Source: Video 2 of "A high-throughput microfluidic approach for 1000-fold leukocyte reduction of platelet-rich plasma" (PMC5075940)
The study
The authors build PDMS microfluidic devices meant to separate leukocytes from platelets in human platelet-rich plasma by size. A centre channel is flanked by two side channels; rows of pill-shaped posts separate them, and a small fraction of fluid is drawn through each gap between posts (nominal gap 16 µm). They compare an original design (OR) with a reduced-shear design (RS) at several driving pressures.

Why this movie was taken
It looks at one device, OR-7 (original design, nominal critical diameter 7 µm, nominal centre channel width 100 µm), at two driving pressures, 6.25 PSI first and then 12.5 PSI. The final leg of the device is shown. The input plasma held 2,600 leukocytes per µL. Leukocytes are fluorescently labelled with the nucleic acid dye SYTO-16 and appear bright in the greyscale image; platelets are unlabelled. The microscope view is on the left, with the centre channel running vertically between the two rows of posts and a side channel on each side. Text on the black area at right gives the pressure and authors' comments. No scale bar, clock or frame interval is given.

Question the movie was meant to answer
Does driving pressure affect where leukocytes travel in this device, and if so, how?

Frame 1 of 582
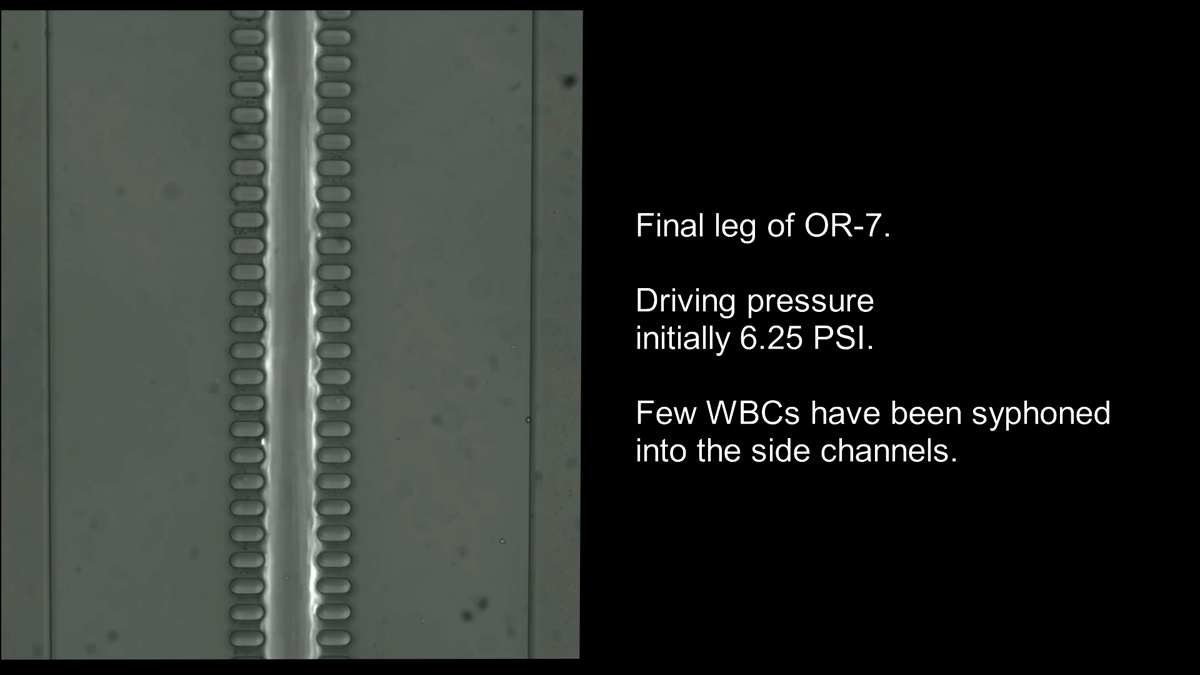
Human leukocytes are being kept in the centre channel while plasma is drawn off sideways through the gaps, where faint unlabelled specks, probably platelets or small clumps, are lying. Leukocytes, typically about 7–15 µm across, could mostly fit through the 16 µm gaps, so this is not simple sieving. In devices of this kind the fraction of flow drawn through each gap, not the gap width, sets the size cutoff [PMC9376077]. A small platelet (2–3 µm) can lie within the thin siphoned layer and leave with it, whereas a leukocyte's centre is held farther out by its own radius, so the cell should bump along the posts and stay in the main stream. Over many gaps, fluid loss concentrates the retained cells.

At 6.25 PSI the SYTO-16 signal fits this: leukocytes form two nearly continuous bright bands hugging the post rows, with a dimmer core between them, and both side channels lack obvious cell streaks, in line with the authors' caption. The bands probably merge many fast cells blurred during exposure, so individual cells cannot be counted. One brighter spot against a post may be a slowed or adherent cell.

Doubling the pressure tests whether this retention holds. Soft leukocytes could be squeezed toward the siphoned layer, the soft PDMS could bulge and thicken that layer, or inertial lift could move cells away from the posts; alternatively, their paths might not change.

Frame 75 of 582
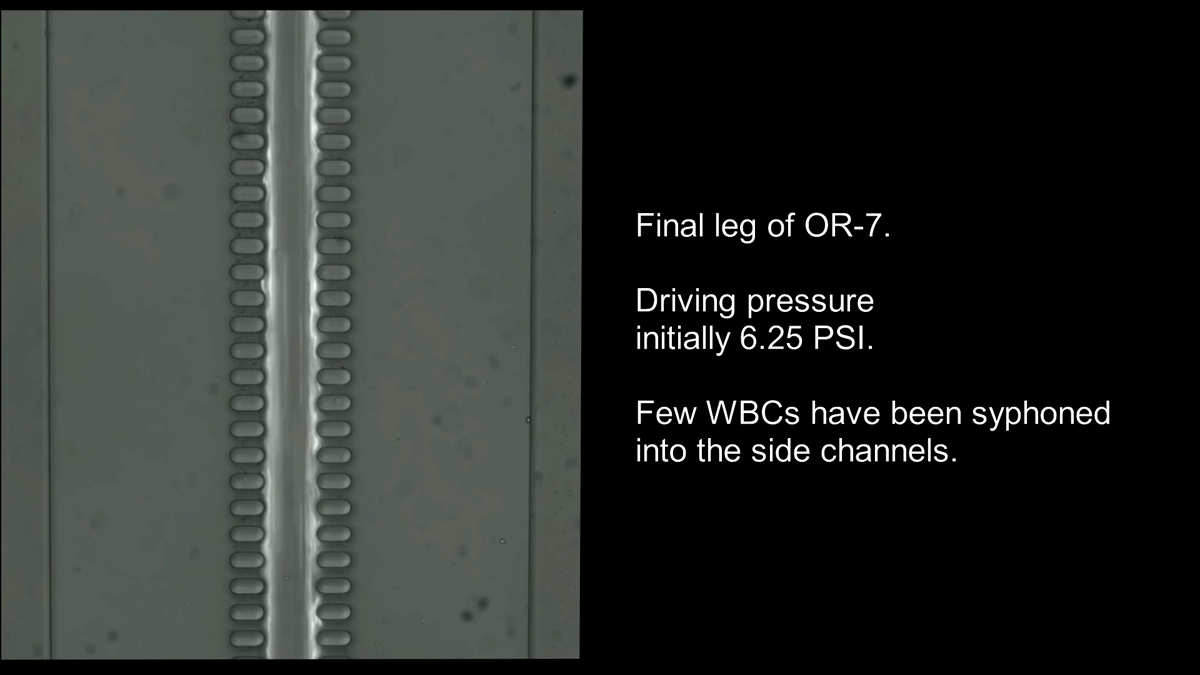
Leukocytes continue to be retained at 6.25 PSI: the two SYTO-16 bands stay pressed to the post rows, and their scalloped outer edges follow the post spacing. This fits cells being drawn slightly toward each gap and then deflected back by the next post, though most individual bumps are not resolved.

Compact bright spots come and go at different posts and gap mouths. One round cell sits at a gap mouth for several frames around frame 36 and then leaves without going deeper. These cells probably linger near the stagnation point on a post, where flow divides between the gap and the main stream, and so blur less than their neighbours.

Retention is not perfect. Late in the interval (frames 60–74) two leukocytes, a faint one just ahead of a brighter one, run through the side channel close outside one post row. Both are already outside the posts when they come into view and travel the length of it as short streaks, so they escaped upstream rather than at these gaps. Such rare leakage agrees with the caption's "few" and sets the baseline for the higher pressure.

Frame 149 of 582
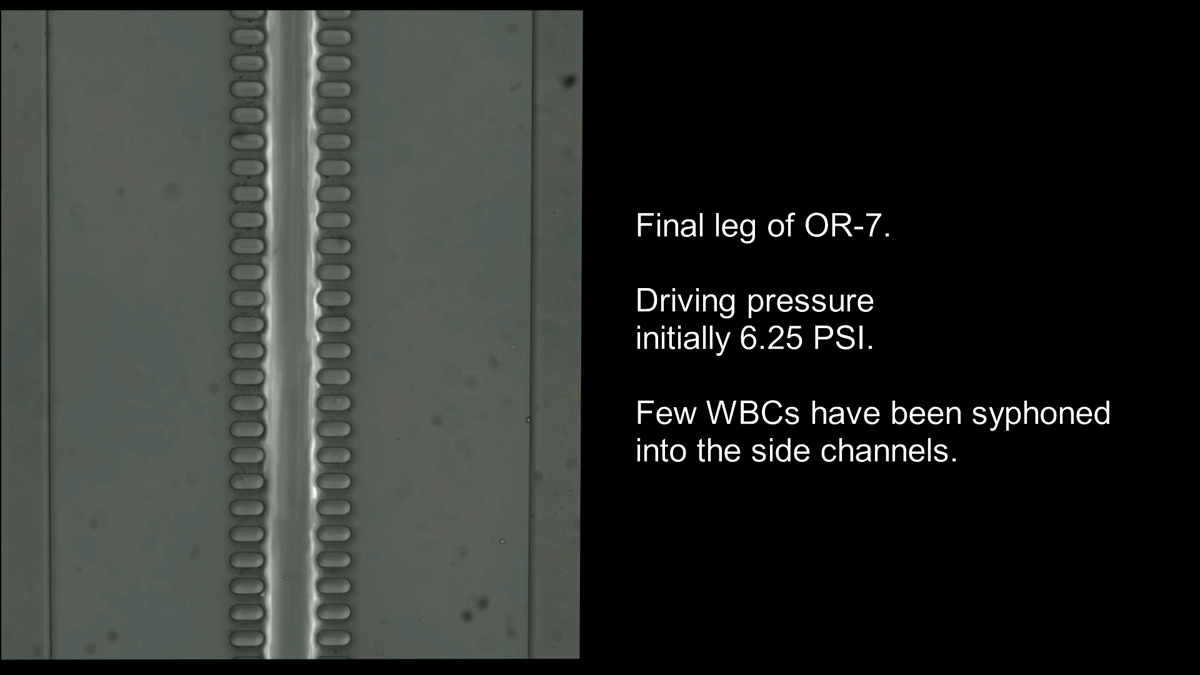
Most leukocytes are still retained at 6.25 PSI, but one that has already escaped is carried past. A SYTO-16 streak enters the view just outside one post row and runs the length of that row between frames 96 and 116. Its successive positions join into one smooth track, so this is a single cell. It was outside the posts when it appeared, so it escaped upstream, and no cell is seen crossing a gap here.

As it travels, the cell drifts several micrometres away from the posts and its steps lengthen by about half. This fits plasma entering through each gap and pushing it outward into faster flow. Such a cell shows up singly because the side channel is sparsely populated.

The two bands otherwise keep their place. Brighter clumps shift along them without persisting, so cells probably arrive unevenly and slow briefly at posts, with no sign of lasting adhesion or clogging. The upstream leakage probably reflects occasional small, soft or crowded cells reaching the siphoned layer, though the movie does not show why this one escaped.

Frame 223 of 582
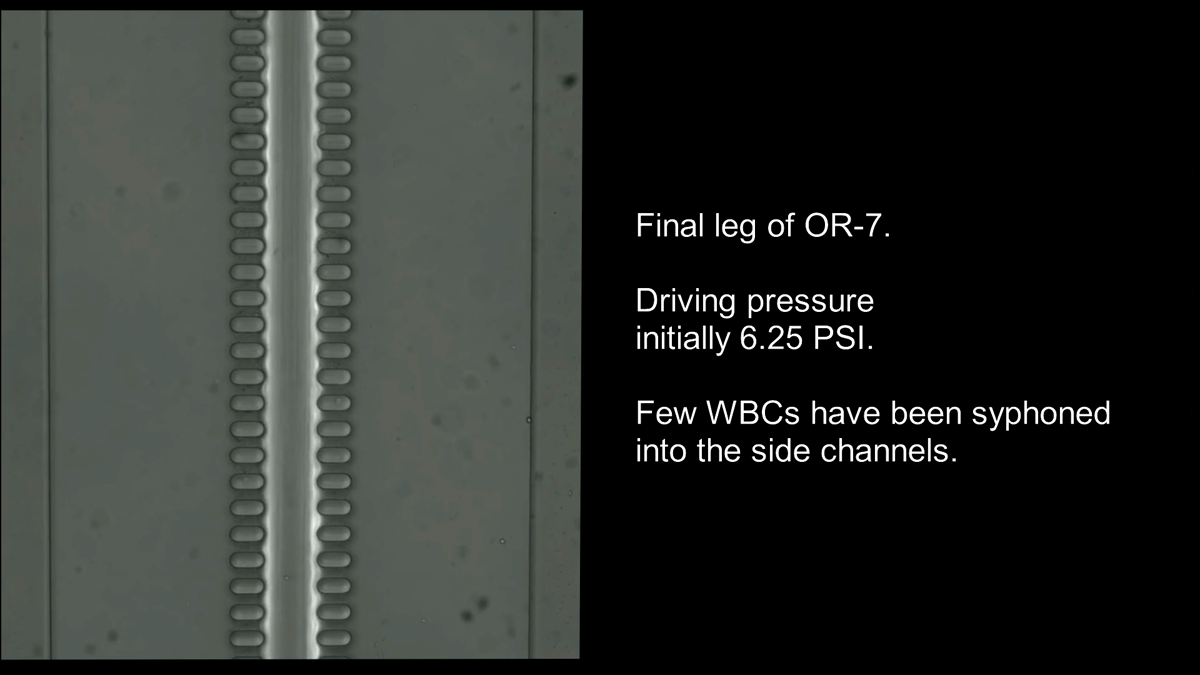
The leukocytes begin to move faster while the label still reads 6.25 PSI. From about frame 178 three escaped cells pass along the side channel beside one post row, each as a long, faint streak covering roughly 110–150 image pixels per frame where earlier escapees at a similar distance from the posts covered about 40. Over the same period the flicker of single cells in the core falls by about half, and by the end of the interval the unlabelled specks in one row's gaps drift outward two to three times faster. Together these mean the flow itself has sped up, either because the pressure is already being raised or because resistance downstream has fallen.

Most leukocytes remain in the bands, and the bands' outer edges now lie slightly closer to the posts, by a micrometre or two. Cells still produce compact bright spots at the gap mouths on both rows. None stays put and none is seen crossing a gap, so a cell drawn partly in can still be returned to the main stream.

By the current frame the bands are smoother with fewer bright clumps, probably because faster cells blur over a longer path in each exposure. The escapees arrive from upstream, so leakage continues at a low level, and faster ones are becoming harder to see.

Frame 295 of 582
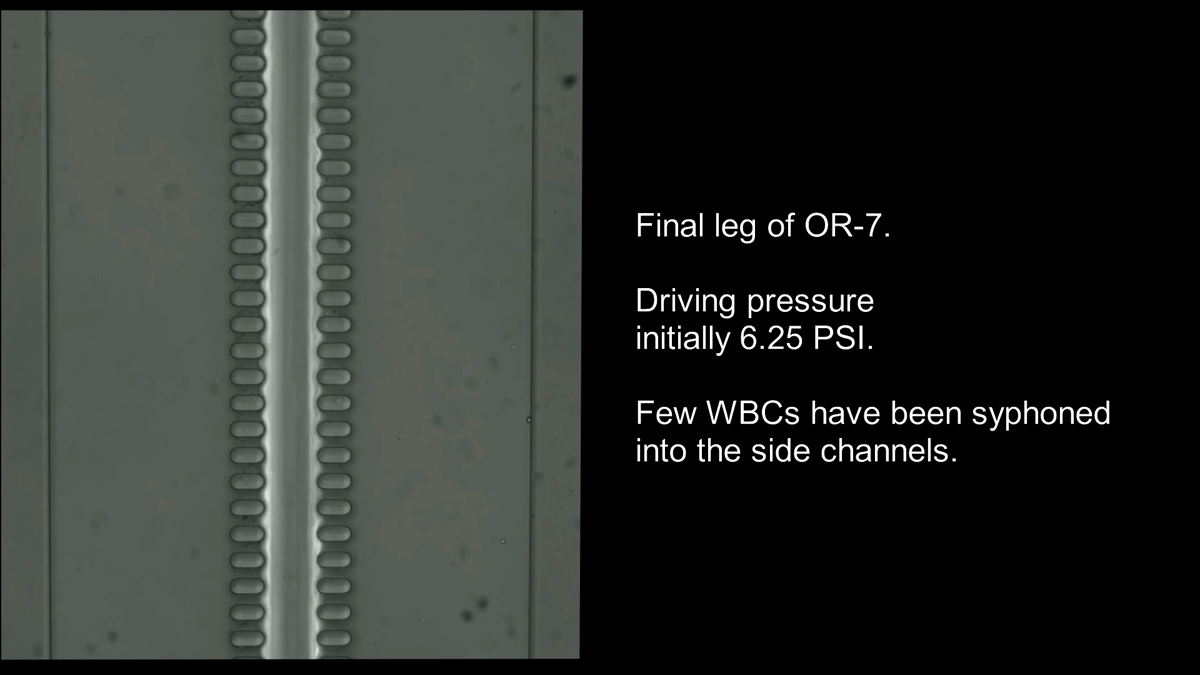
The leukocytes travel in the faster flow set up in the last interval, and their distribution between the post rows is changing, although the label still reads 6.25 PSI. The band on the row that began dimmer grows brighter and leans a little farther toward its gaps, while the other band dims near the end. Cells or flow are therefore being shared out differently between the two sides.

A few escaped cells pass along the side channel as very faint, long streaks near frames 235–241 and 258–261, so upstream leakage has not stopped; at this speed such cells are close to invisible. Between about frames 270 and 297 a diffuse glow, probably an out-of-focus leukocyte, enters a gap in the row on that side, reaches about the middle and is lost. No exit streak follows, so it may have been pushed back. Dark unlabelled specks, probably platelets or small clumps, meanwhile move steadily outward through the gaps.

Along one band several neighbouring posts brighten briefly late in the interval, curving toward each gap and back at the next post. This could be one leukocyte blurred over several posts or a short train of cells, and it supports repeated bumping. Nothing stays fixed, so there is no sign of adhesion or clogging, but the flow is no longer a steady baseline.

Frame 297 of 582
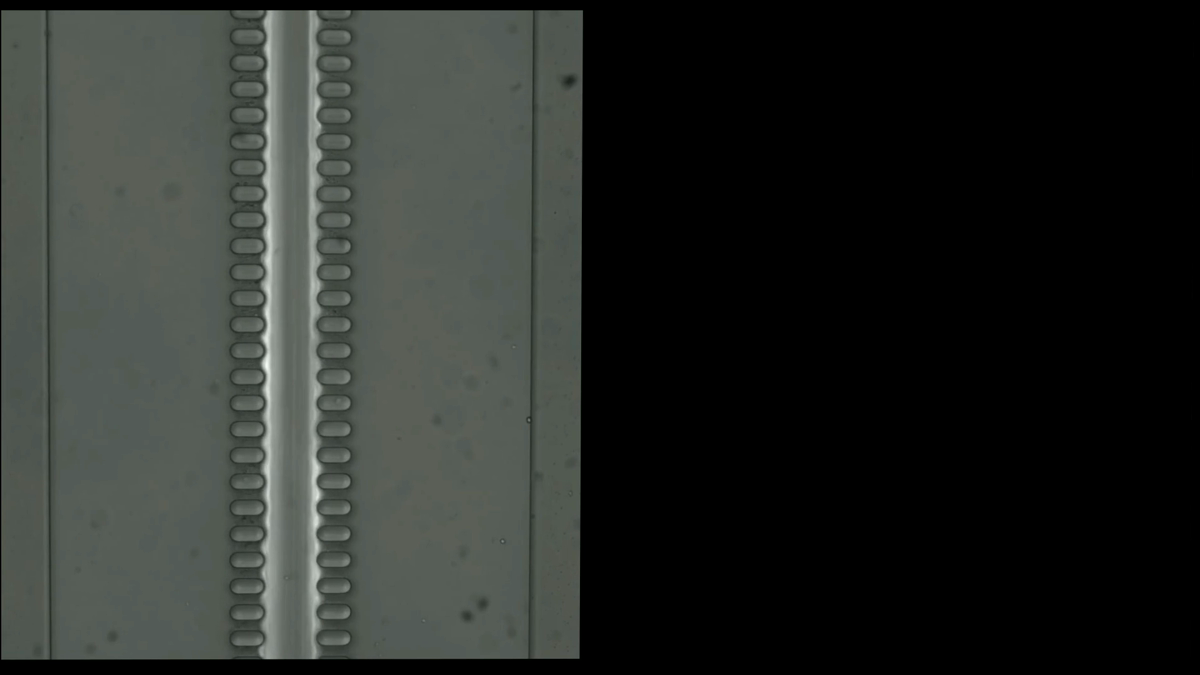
The leukocytes have not visibly changed their paths across these few frames. Both SYTO-16 bands still press against the post rows around a dimmer core, and neither side channel shows a clear cell streak.

The authors' 6.25 PSI caption disappears at frame 297, but this does not mark the moment when the flow changes. Cells and unlabelled specks were already moving two to three times faster well before it, so the caption probably lags behind the real rise in pressure, or the flow had risen for another reason. The test for retention is therefore not whether the bands look different at the caption change but whether cells begin to pass through the gaps in view, which none has clearly done so far.

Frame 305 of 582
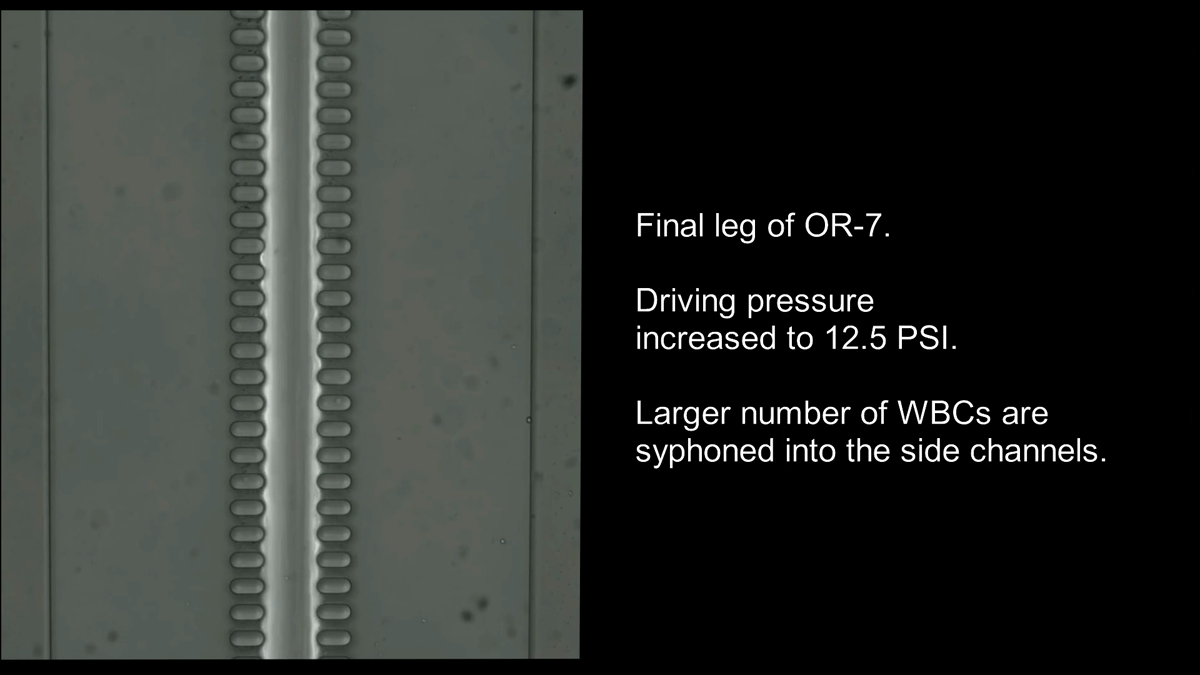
The leukocytes are now labelled as driven at 12.5 PSI, and most still keep to the post rows around the dimmer core. The balance between the rows has tipped, however: the band that began dimmer is now the brighter of the two. Compact bright spots come and go at gap mouths on both rows. The authors' new caption says more leukocytes are siphoned into the side channels, but I see no clear cell streaks there yet, so these few frames do not show it.

In slow viscous flow through a rigid device, doubling the pressure would double speed and shear but leave the fraction drawn through each gap the same, so rigid cells should keep their paths. More escape per cell would therefore suggest that the soft PDMS bulges and changes the flow split, as reported for a later device of this type [PMC9376077], that leukocytes deform and move closer to the posts, or that inertia alters their paths. The specks in one row's gaps have already sped up by more than the factor of two that rigid walls would give, which hints at bulging but does not prove it. A larger count alone could also reflect more cells passing per second.

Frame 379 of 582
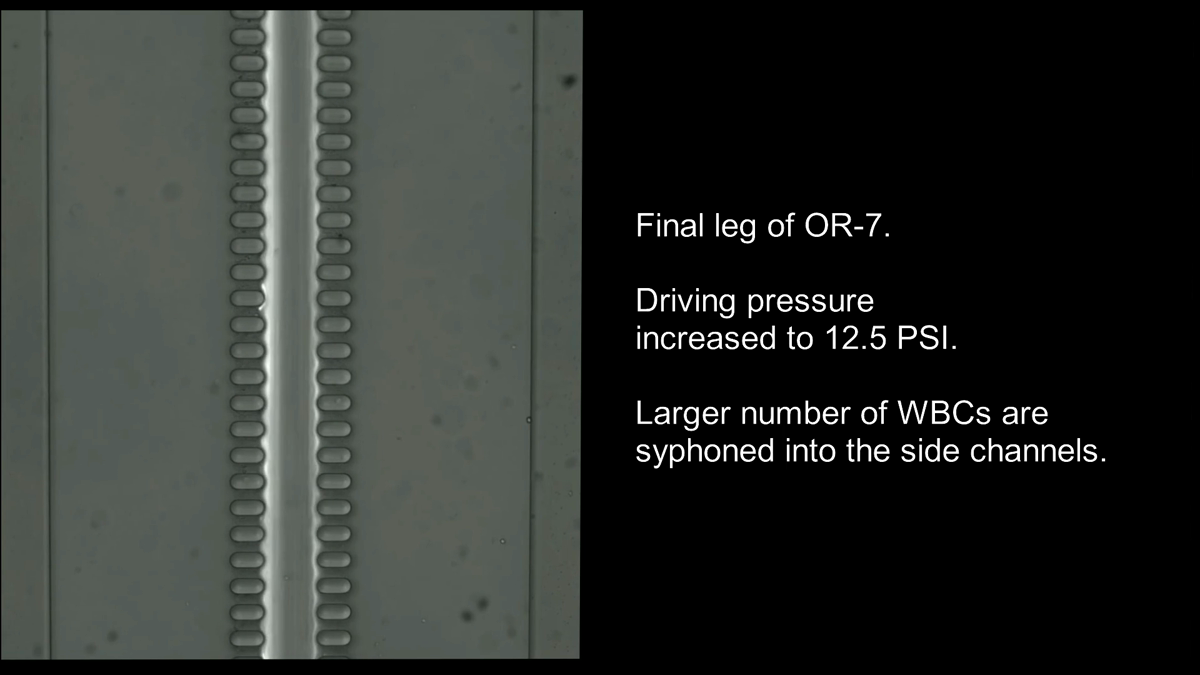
Leukocytes have begun to pass through the gaps. Between about frames 305 and 341 a diffuse SYTO-16 glow, probably a leukocyte above or below the focal plane, moves steadily through one gap from mouth to outer end. It then leaves as a faint streak that is carried along the side channel until about frame 351. This is the first complete crossing in view.

In the opposite row, two small, sharply focused SYTO-16 spots cross different gaps at about frames 347–363 and 362–377, each in roughly 15 frames. They look narrower and dimmer than cells at the gap mouths, so they may be small leukocytes or labelled fragments, and their exits are not seen. In the current frame another, much brighter cell sits at a gap mouth in that row, curving around the end of a post. Its brightness suggests a cell slowing where the flow divides, and a single frame cannot decide whether it will leave or be bumped back.

Most leukocytes still travel against the posts at 12.5 PSI. The bands have not moved inward, so inertial lift is not visibly pushing cells away from the posts. Crossings on both rows, after none was completed in view at the lower setting, begin to support the caption.

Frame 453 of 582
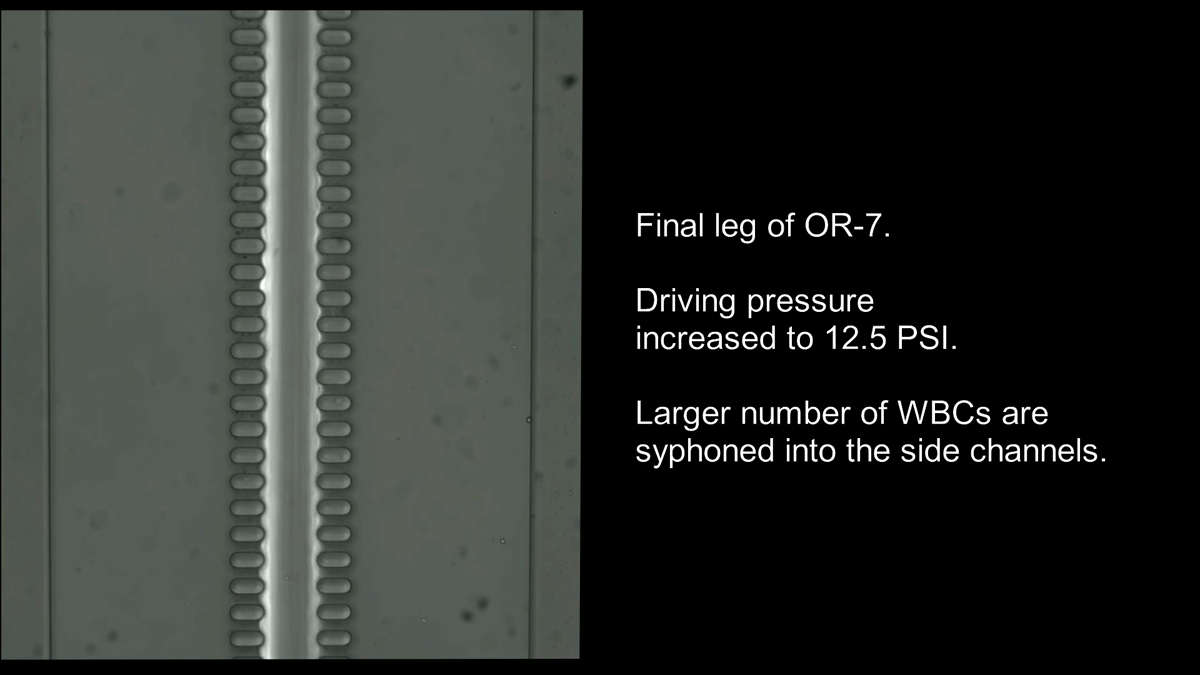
A leukocyte now crosses completely at 12.5 PSI. A bright, compact SYTO-16 spot enters one gap at about frame 396, moves steadily outward over some 20–25 frames, and leaves the outer end at about frame 420. It curves around the next post and is swept away along the side channel as a streak. The compact spots seen in this gap are therefore one cell, and its exit is seen. It moves at about the same pace as the unlabelled specks in the gaps of that row, so it is being carried by the leakage flow rather than sticking.

In the opposite row a diffuse glow, probably an out-of-focus leukocyte, enters a gap at about frame 428 and is well inside it by the current frame. The cell at the gap mouth in the last note was most likely bumped back, because it left within a frame and nothing followed deeper in that gap.

Other cells still brighten gap mouths, mostly along one row, while the bands stay against the posts. Escape is still the fate of a minority. It could reflect a thicker siphoned layer, cell deformation or small size, and these few cells cannot tell those apart.

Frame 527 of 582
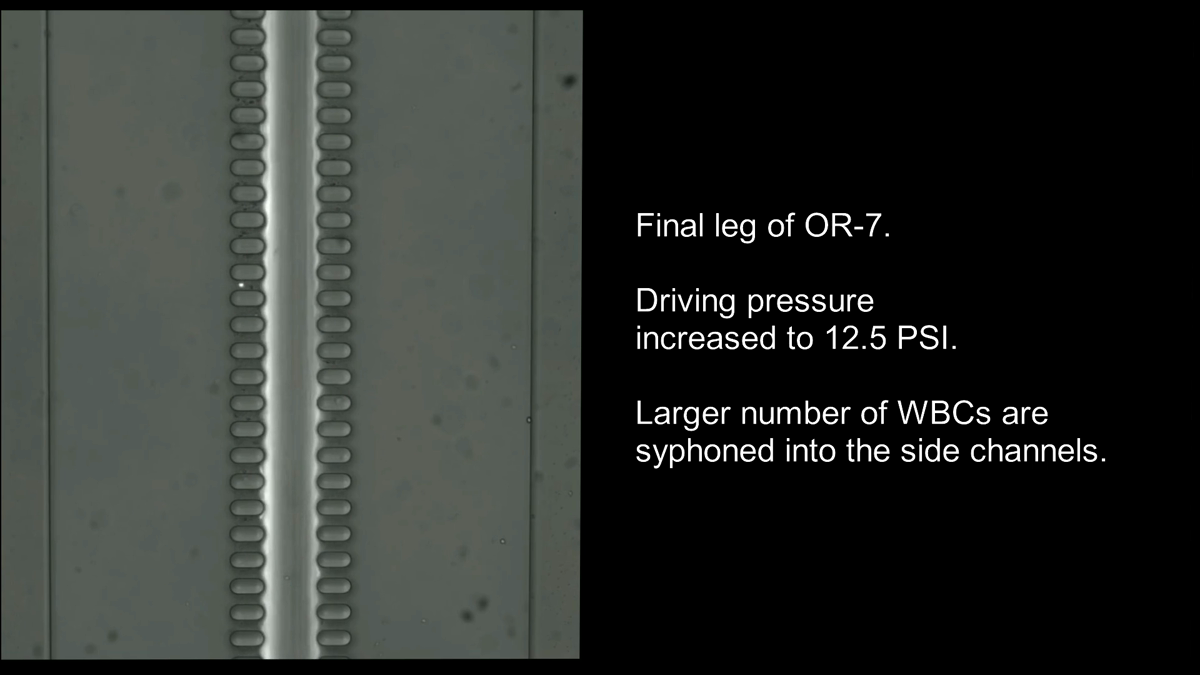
Leukocytes now escape repeatedly at 12.5 PSI, through both post rows. In one row, a bright SYTO-16 cell crosses a gap between about frames 465 and 496, leaves its outer end and runs along the side channel. A smaller spot crosses the neighbouring upstream gap in only about 10 frames (485–493). By the current frame a third, bright cell is past the middle of a gap farther upstream. In the opposite row, two diffuse glows, probably out-of-focus leukocytes, also cross: the one already inside a gap leaves at about frame 462 and another at about frame 513, each followed by a faint streak in the side channel.

Once inside the siphoned layer, these cells are not bumped back. The bright cells move at close to the average speed of the unlabelled specks in that row, so leakage flow carries them. The small spot moves about twice as fast, perhaps because it rides the fast middle of the gap while larger cells are slowed by the walls.

No complete crossing was seen in view at the 6.25 PSI label. The contrast fits a larger siphoned fraction in a bulging device or softer cells deforming under shear. Greater cell throughput could also raise the count, and most leukocytes remain in the bands.

